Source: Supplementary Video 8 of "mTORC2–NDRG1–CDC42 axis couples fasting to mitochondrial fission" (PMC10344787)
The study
The authors ask how fasting and lipid availability act through the kinase complex mTORC2 and its downstream target NDRG1 on mitochondrial shape and respiration, using mouse liver and cultured cells.

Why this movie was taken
It is the mutant half of a pair; the companion movie shows wild-type NDRG1. NIH3T3 mouse fibroblasts express mCherry-tagged NDRG1 Ser336Ala (red, labelled NDRG1 S336A), in which serine 336 is replaced by alanine so that it cannot be phosphorylated there. ER-Tracker Green (green) stains the endoplasmic reticulum. Cells were in serum-free medium with the dye for 30 min, then washed and imaged live. Single panel, both colours merged; single confocal planes, 63x objective. A white box marks a region; its meaning is not stated, but the related figure has magnified insets. The methods give one frame per 27 s for dual-channel imaging, over 10 min; this file has 18 frames. No clock or scale bar is visible in the frames seen.

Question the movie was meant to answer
Where is the mutant NDRG1 relative to the endoplasmic reticulum, and does this change over time?

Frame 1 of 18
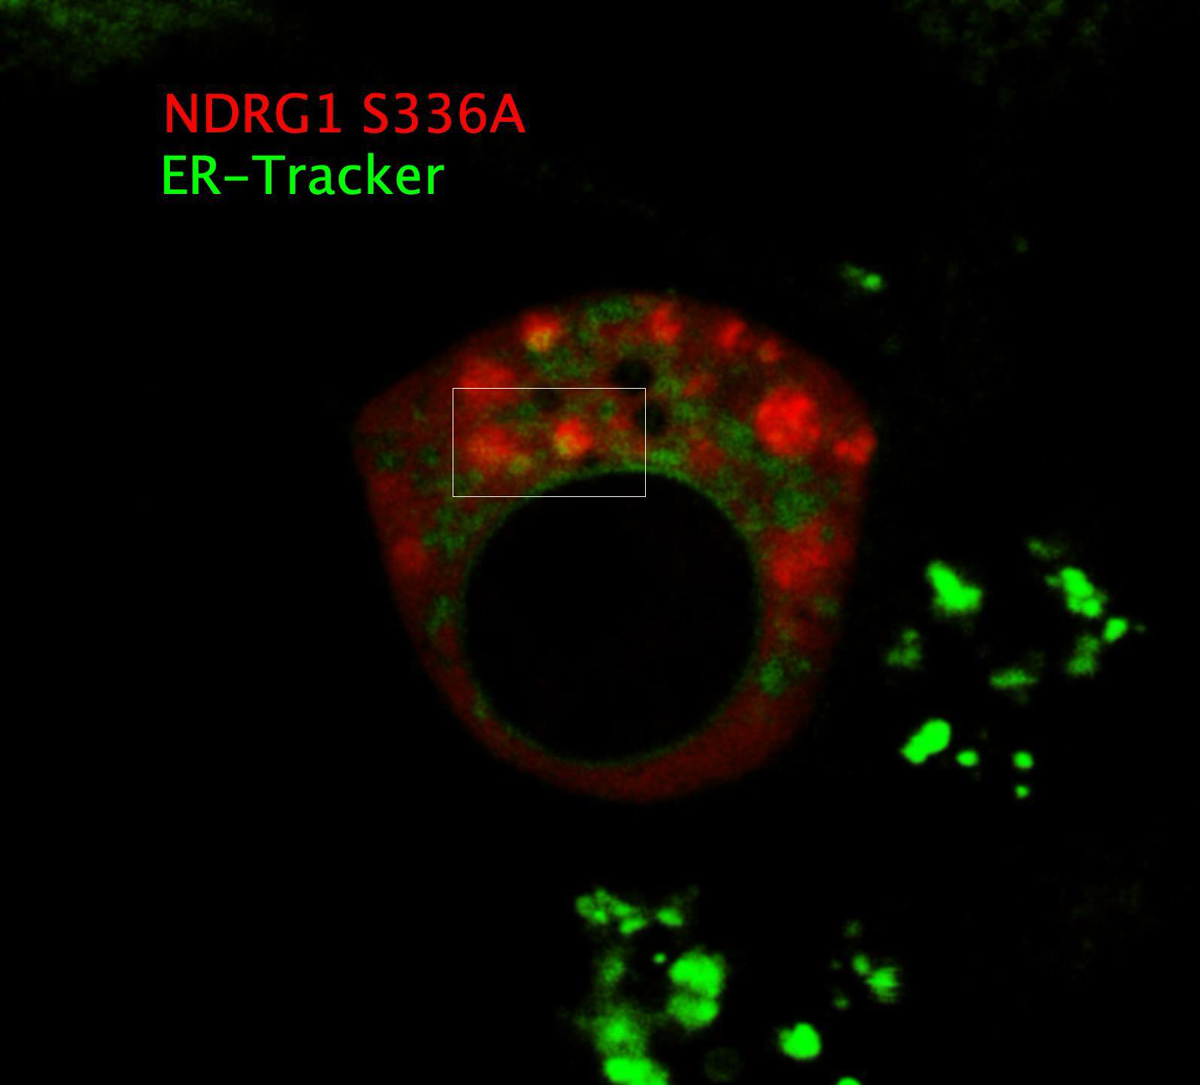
NDRG1 is a mainly cytosolic protein that, in this study, acts downstream of mTORC2, linking nutrient state to mitochondrial shape. The ER matters because, in other cells, ER tubules wrap mitochondria and mark where they divide. Replacing serine 336 with alanine removes one phosphorylation site, so the movie asks whether NDRG1 lacking this phosphate still associates with ER, and whether any contact lasts. Mitochondria are unlabelled, so division itself cannot be judged.

At the start, one fibroblast clearly expresses the mutant, which fills its cytosol, stays out of the nucleus and concentrates in rounded bodies of varied size. ER-Tracker outlines the nuclear envelope, which is continuous with the ER, and marks patchy perinuclear ER. Most mutant-rich bodies lie beside or between ER patches; signals coincide at only a few, including one inside the box. In a single confocal plane, such overlap shows proximity, not binding. The bodies could be vesicle-associated pools, aggregates of overexpressed protein, or lysosomes, where mCherry persists. Small round voids excluding both labels are probably lipid droplets or vacuoles.

The cell is compact for a fibroblast, perhaps rounded or sectioned high. Intense ER-Tracker clumps outside it lack mutant signal and a reticular pattern, so they probably represent dye accumulated in non-expressing neighbours or cell remnants.

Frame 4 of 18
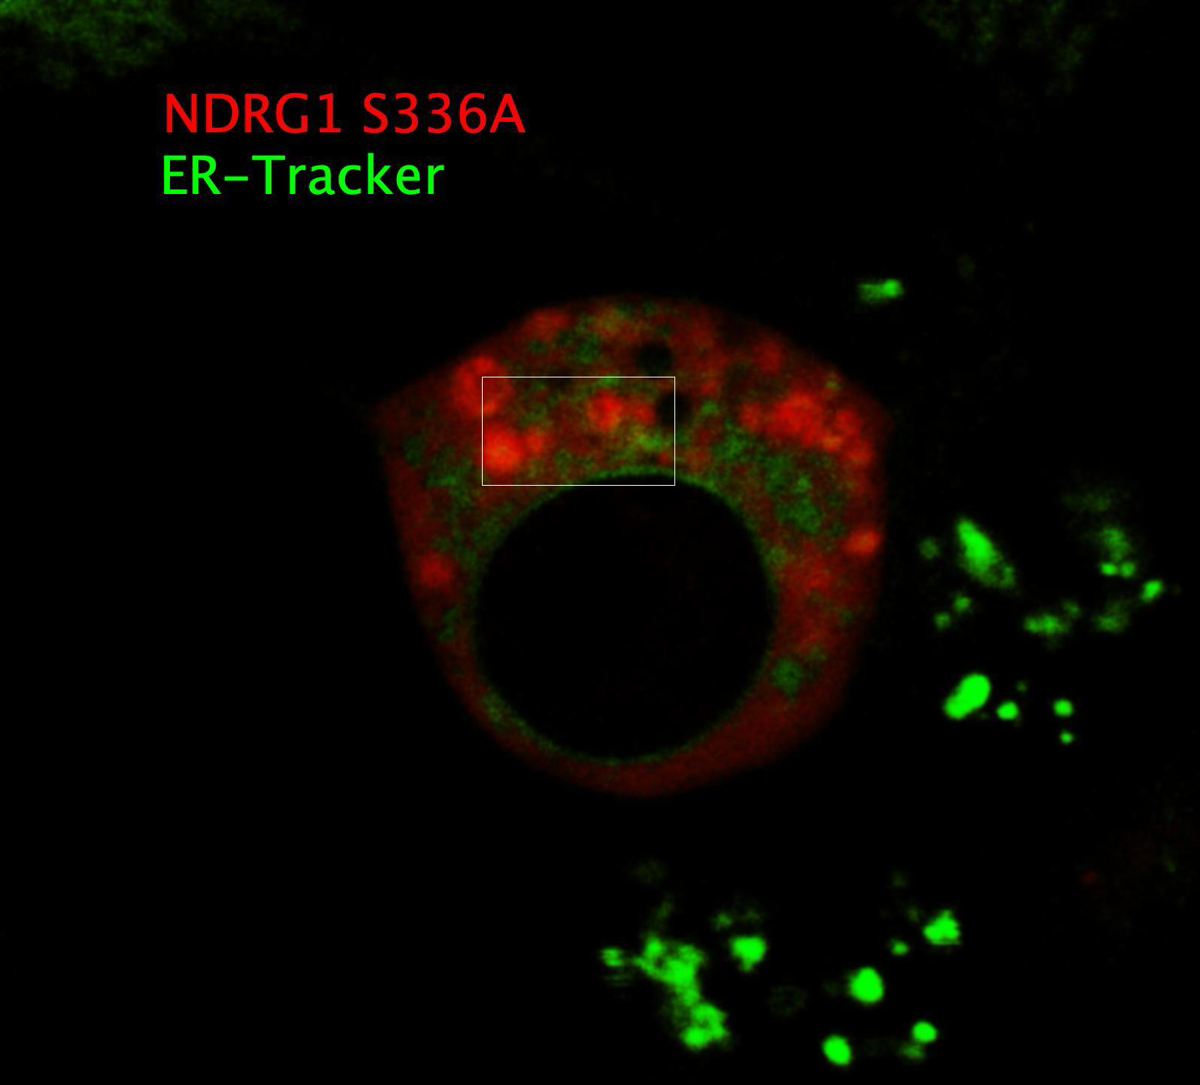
Over about 80 s, the mutant NDRG1 bodies move and reorganise while much of the ER pattern persists. The conspicuous boxed body near the lipid-droplet-like void keeps its ER-Tracker overlap for three successive frames, then carries mostly mutant signal with ER beside it. This contact may be loosening, but one frame in a single plane cannot separate detachment from ER slipping out of focus.

Near the opposite cell shoulder, the largest mutant-rich body gives way to a looser cluster of smaller ones, and the bright group on the nucleus's flank below it disperses into diffuse signal. Fragmentation or rotation through the plane could explain both. At the shoulder nearer the box, one large body now has a dimmer centre, which fits mutant protein around a vesicle better than a solid aggregate, though this is tentative.

The intense extracellular-looking ER-Tracker clumps shift together while distant reticular ER stays put, so stage drift is not the cause. Living, dye-loaded compartments within a moving neighbour now seem likelier than scattered remnants.

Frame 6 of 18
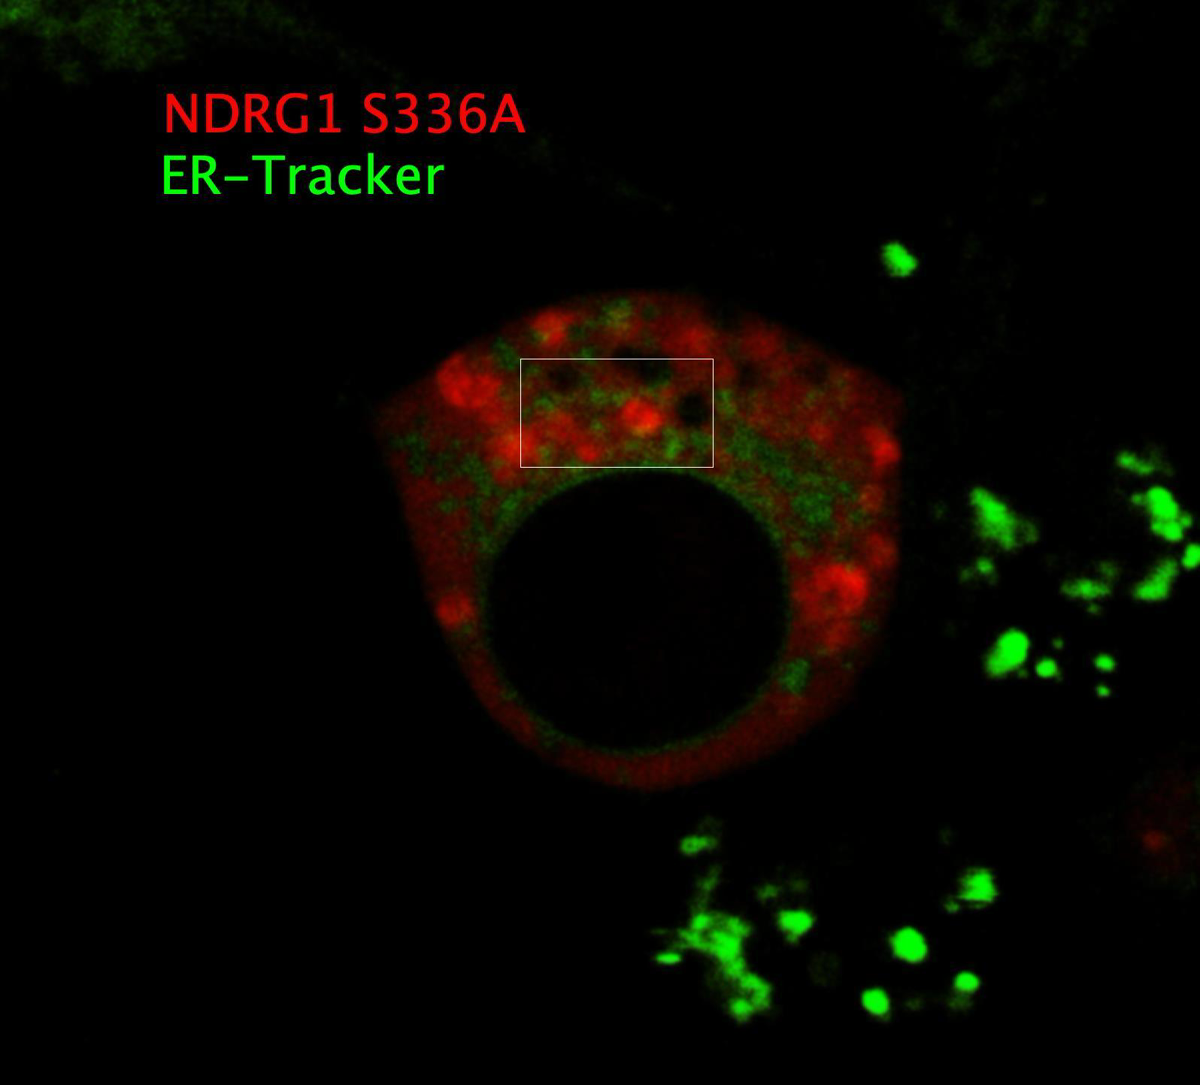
The boxed mutant NDRG1 body stays beside the same droplet-like void over these roughly 54 s, with ER against it but almost none on it: overlap nearly disappears, then returns as a trace at its edge. The box follows it, so it is probably the authors' tracked example. Overlap has therefore loosened since the start, yet NDRG1 without the Ser336 phosphate remains near ER for at least a couple of minutes, though proximity is still not binding.

Elsewhere the mutant pool is rearranging faster than the ER. The cluster at the opposite shoulder fades, while diffuse signal beside the nucleus on that side sharpens into a large body with a dim centre. This strengthens the case for mutant protein around vesicles, probably endosomes or lysosomes, but movement through the plane could produce both changes.

The dye-loaded clumps continue to advance together, while the nucleus of the expressing cell moves much less in the same direction, supporting a separate, migrating neighbour. A faintly mutant-labelled region nearby brightens as it travels the same way, probably entering the plane, so a weakly expressing cell may be moving with the clumps.

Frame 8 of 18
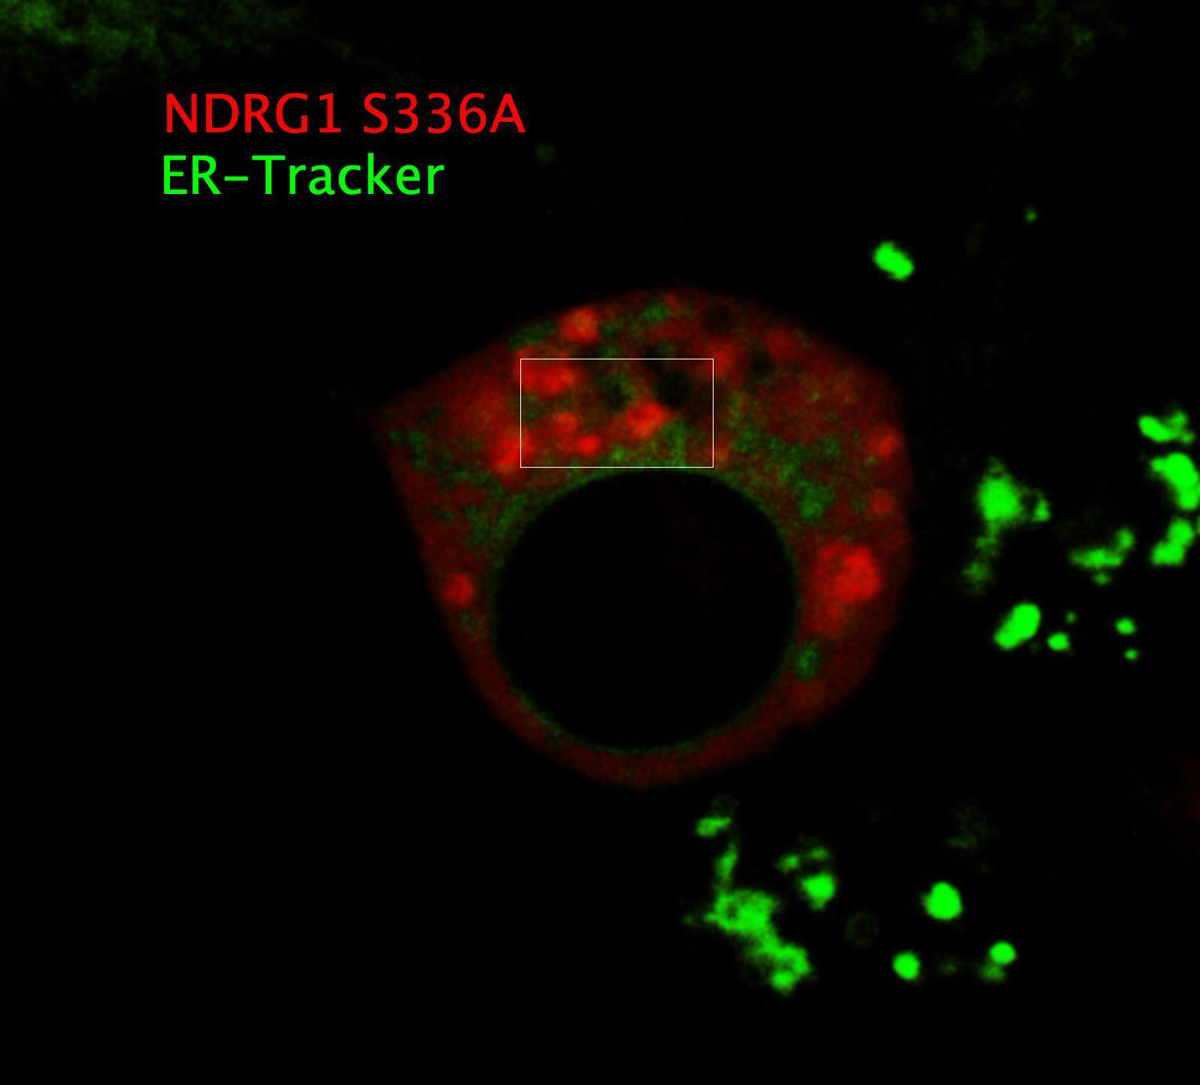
Mutant NDRG1 keeps its association with the boxed body for another ~54 s while its surroundings rearrange. The body passes through a partly hollow profile and becomes angular, with ER close beneath and slight signal overlap at its edge, so S336A still permits sustained proximity to ER. A droplet-like void beside it shrinks from view as another moves close, so the body is probably not tethered to one droplet. The body hardly changes position, and the box stays fixed with it.

Beside the nucleus, the large hollow-looking body becomes lobed, then compact but still mottled inside. Clustered vesicles turning through the plane could explain this; condensing protein is not excluded, but would not obviously leave several dim spots. Nearby ER patches persist.

The faint mutant-labelled region leaves view. It moves in roughly the same direction as the dye-loaded clumps, so they may share a weakly expressing neighbour.

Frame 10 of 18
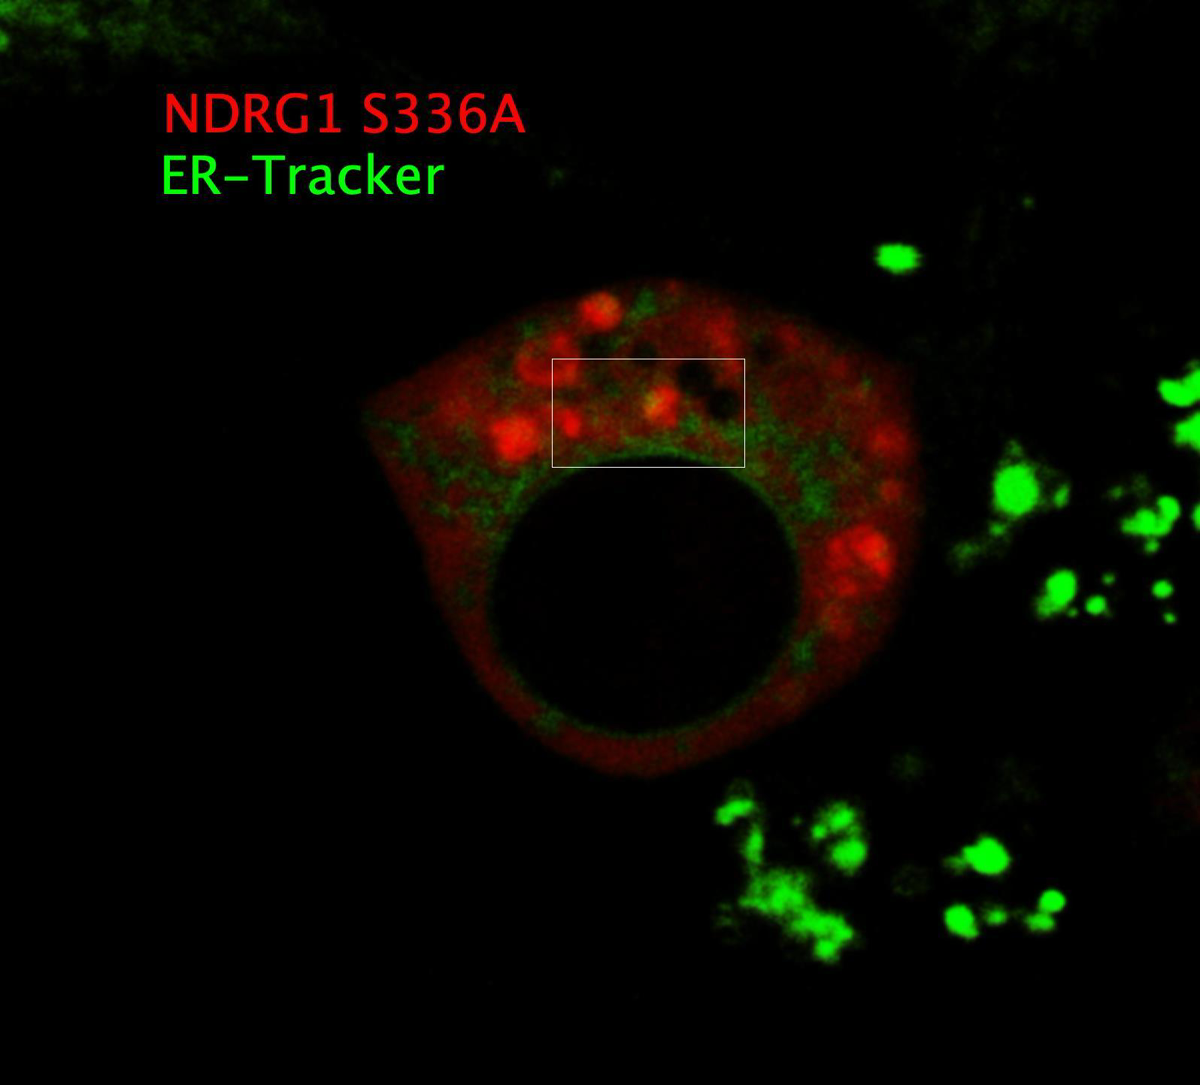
Mutant NDRG1 in the boxed body regains clear overlap with ER-Tracker over these ~54 s. The body rounds up, stays beside droplet-like voids and shows a mixed-signal patch in both new frames, stronger than the edge contact before. The S336A protein therefore seems to have a persistent but fluctuating relationship with ER, probably as tubules slide over the body or in and out of the plane; dye held inside the body could look the same, and co-localisation at this resolution cannot establish binding. The box shifts with the body again, as expected for a followed example.

Beside the nucleus, the compact, mottled body resolves into several packed, rounded units with dimmer seams, favouring clustered vesicles over condensing protein. Near the opposite shoulder, another body opens into a ring while its neighbour enlarges and brightens, and a small body by the nucleus vanishes from the section. Perinuclear ER patches largely persist.

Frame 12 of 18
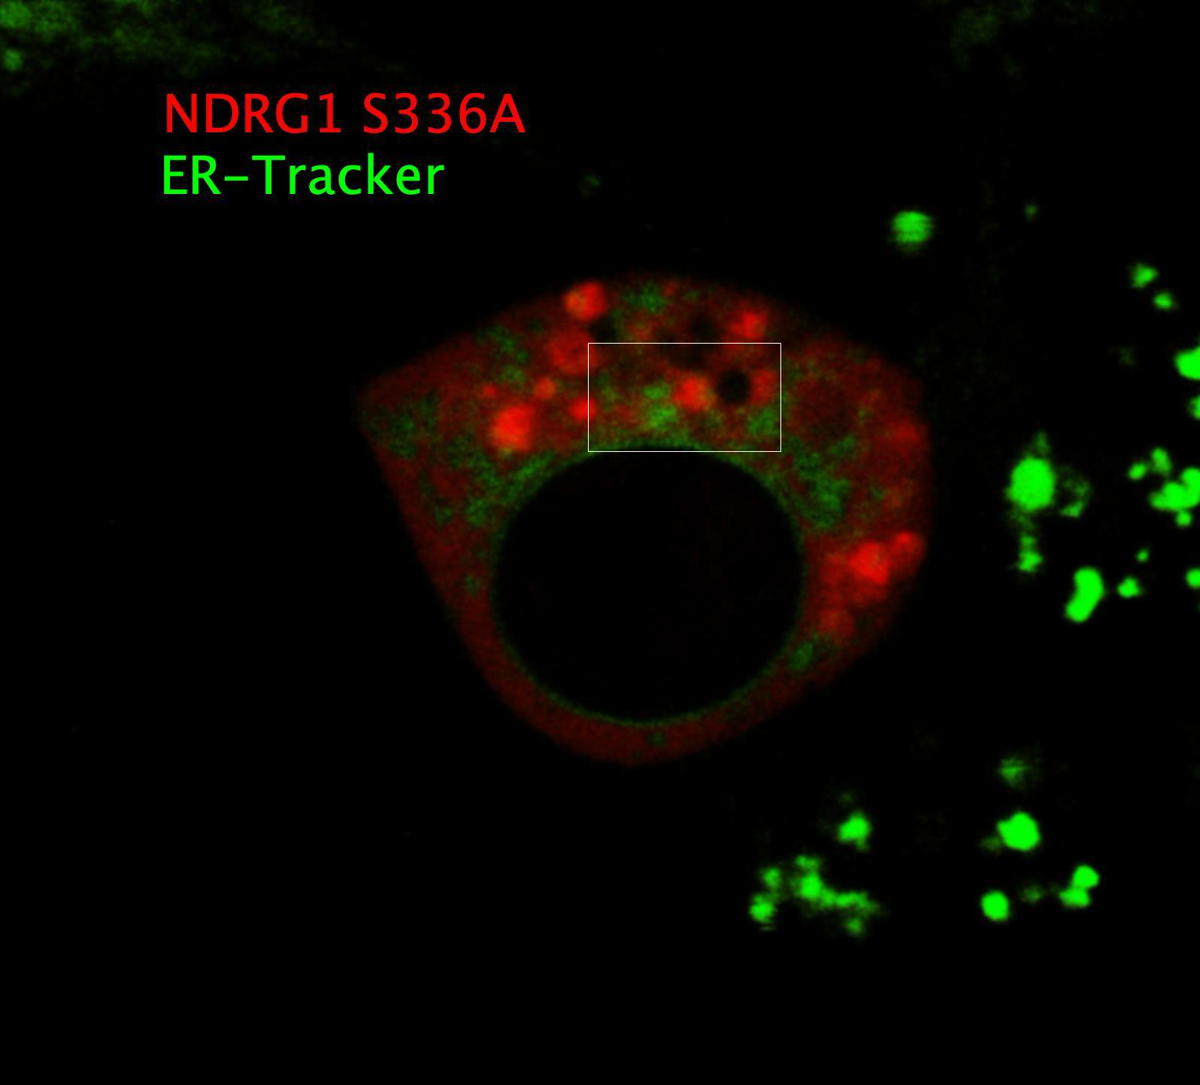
Mutant NDRG1 in the boxed body stays beside ER for another ~54 s, but the geometry of the contact changes. The clear mixed-signal patch shrinks to a weaker trace as the body becomes lobed and then compact, while ER signal builds up against its nuclear side. ER has probably slid off the body's face to lie alongside it, so losing overlap need not mean losing contact. A second mutant-rich body now flanks the neighbouring droplet-like void, so the void sits between two of them. Shared crowding near the nucleus could explain this without any NDRG1-specific tether.

In the cluster on the nucleus's flank, one rounded unit separates toward the cell edge, then the units press together again closer to that edge. This supports distinct, mobile vesicles rather than one condensate. The ring near the opposite shoulder fills in, probably by tilting or moving through the plane, so hollow profiles alone are weak evidence for vesicles. Perinuclear ER remains patchy and largely in place.

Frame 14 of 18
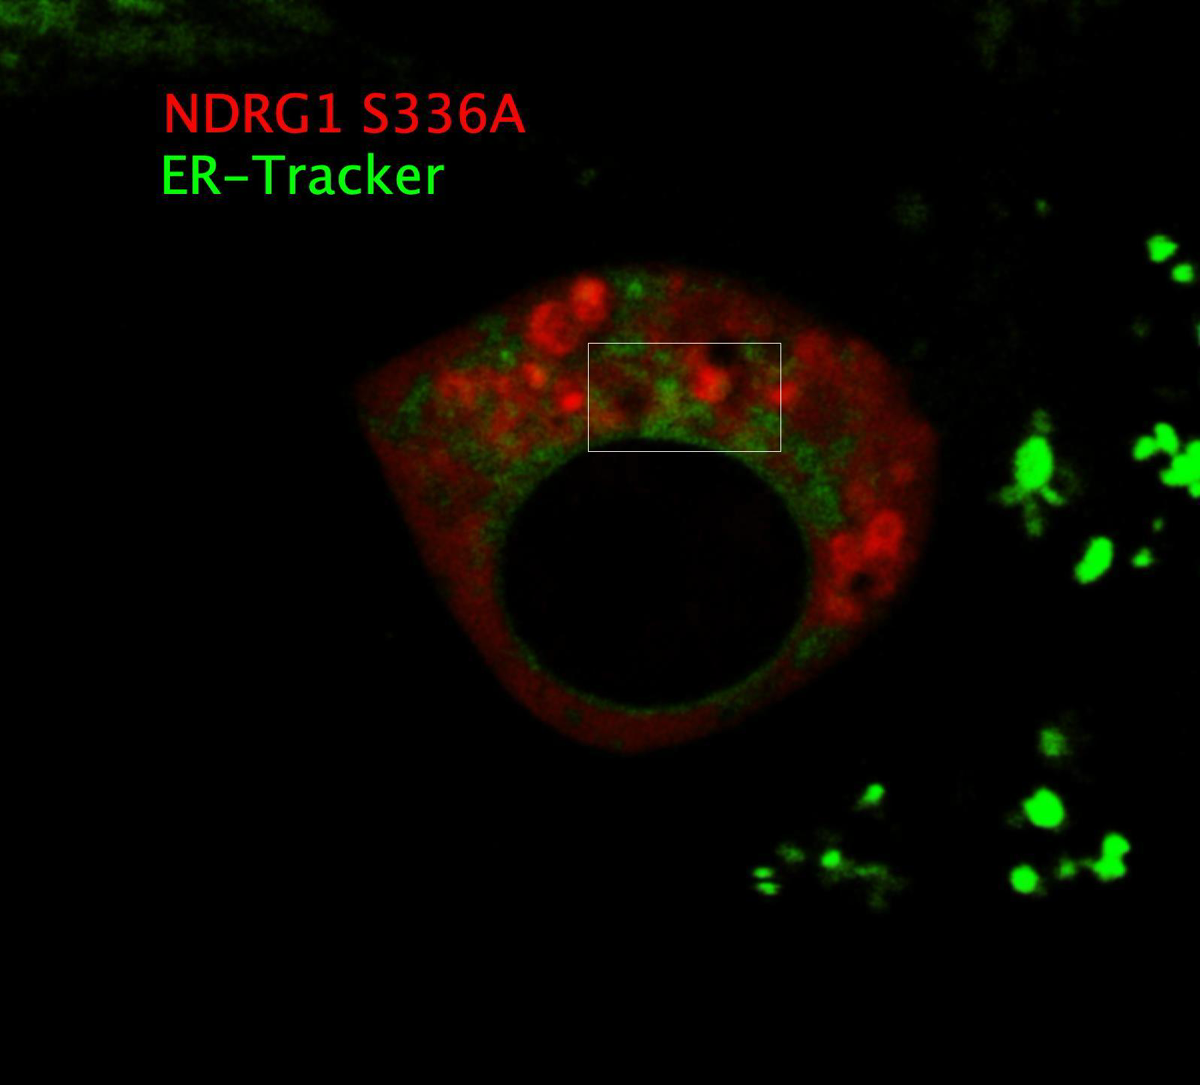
The mutant NDRG1 body in the box stays against ER for another ~54 s, but its direct overlap dwindles. A small mixed-signal patch on one side is only a faint trace by the second frame, with ER still lying between the body and the nucleus. Mutant-rich bodies across the cell also carry less ER-Tracker than before while the ER itself does not dim, so the two signals are separating generally, not only here. A droplet-like void now lies on the body's cell-edge side rather than beside it, by moving or by exchange with another void, and the second body no longer shares it. That arrangement was transient, whereas ER has stayed adjacent without the Ser336 phosphate, which could still reflect crowding near the nucleus.

At the opposite shoulder, the brightest body breaks up or leaves the plane within one frame. Two others nearer the cell edge come together, and the larger opens into a ring. They remain separately outlined, so they have docked or merely touch; fusion is not shown. The cluster on the nucleus's flank also resolves into rings and lobes around a small void excluding both labels. Repeated dim centres in separate bodies favour mutant protein around vesicles, probably endosomes or lysosomes, although their identity needs a marker.

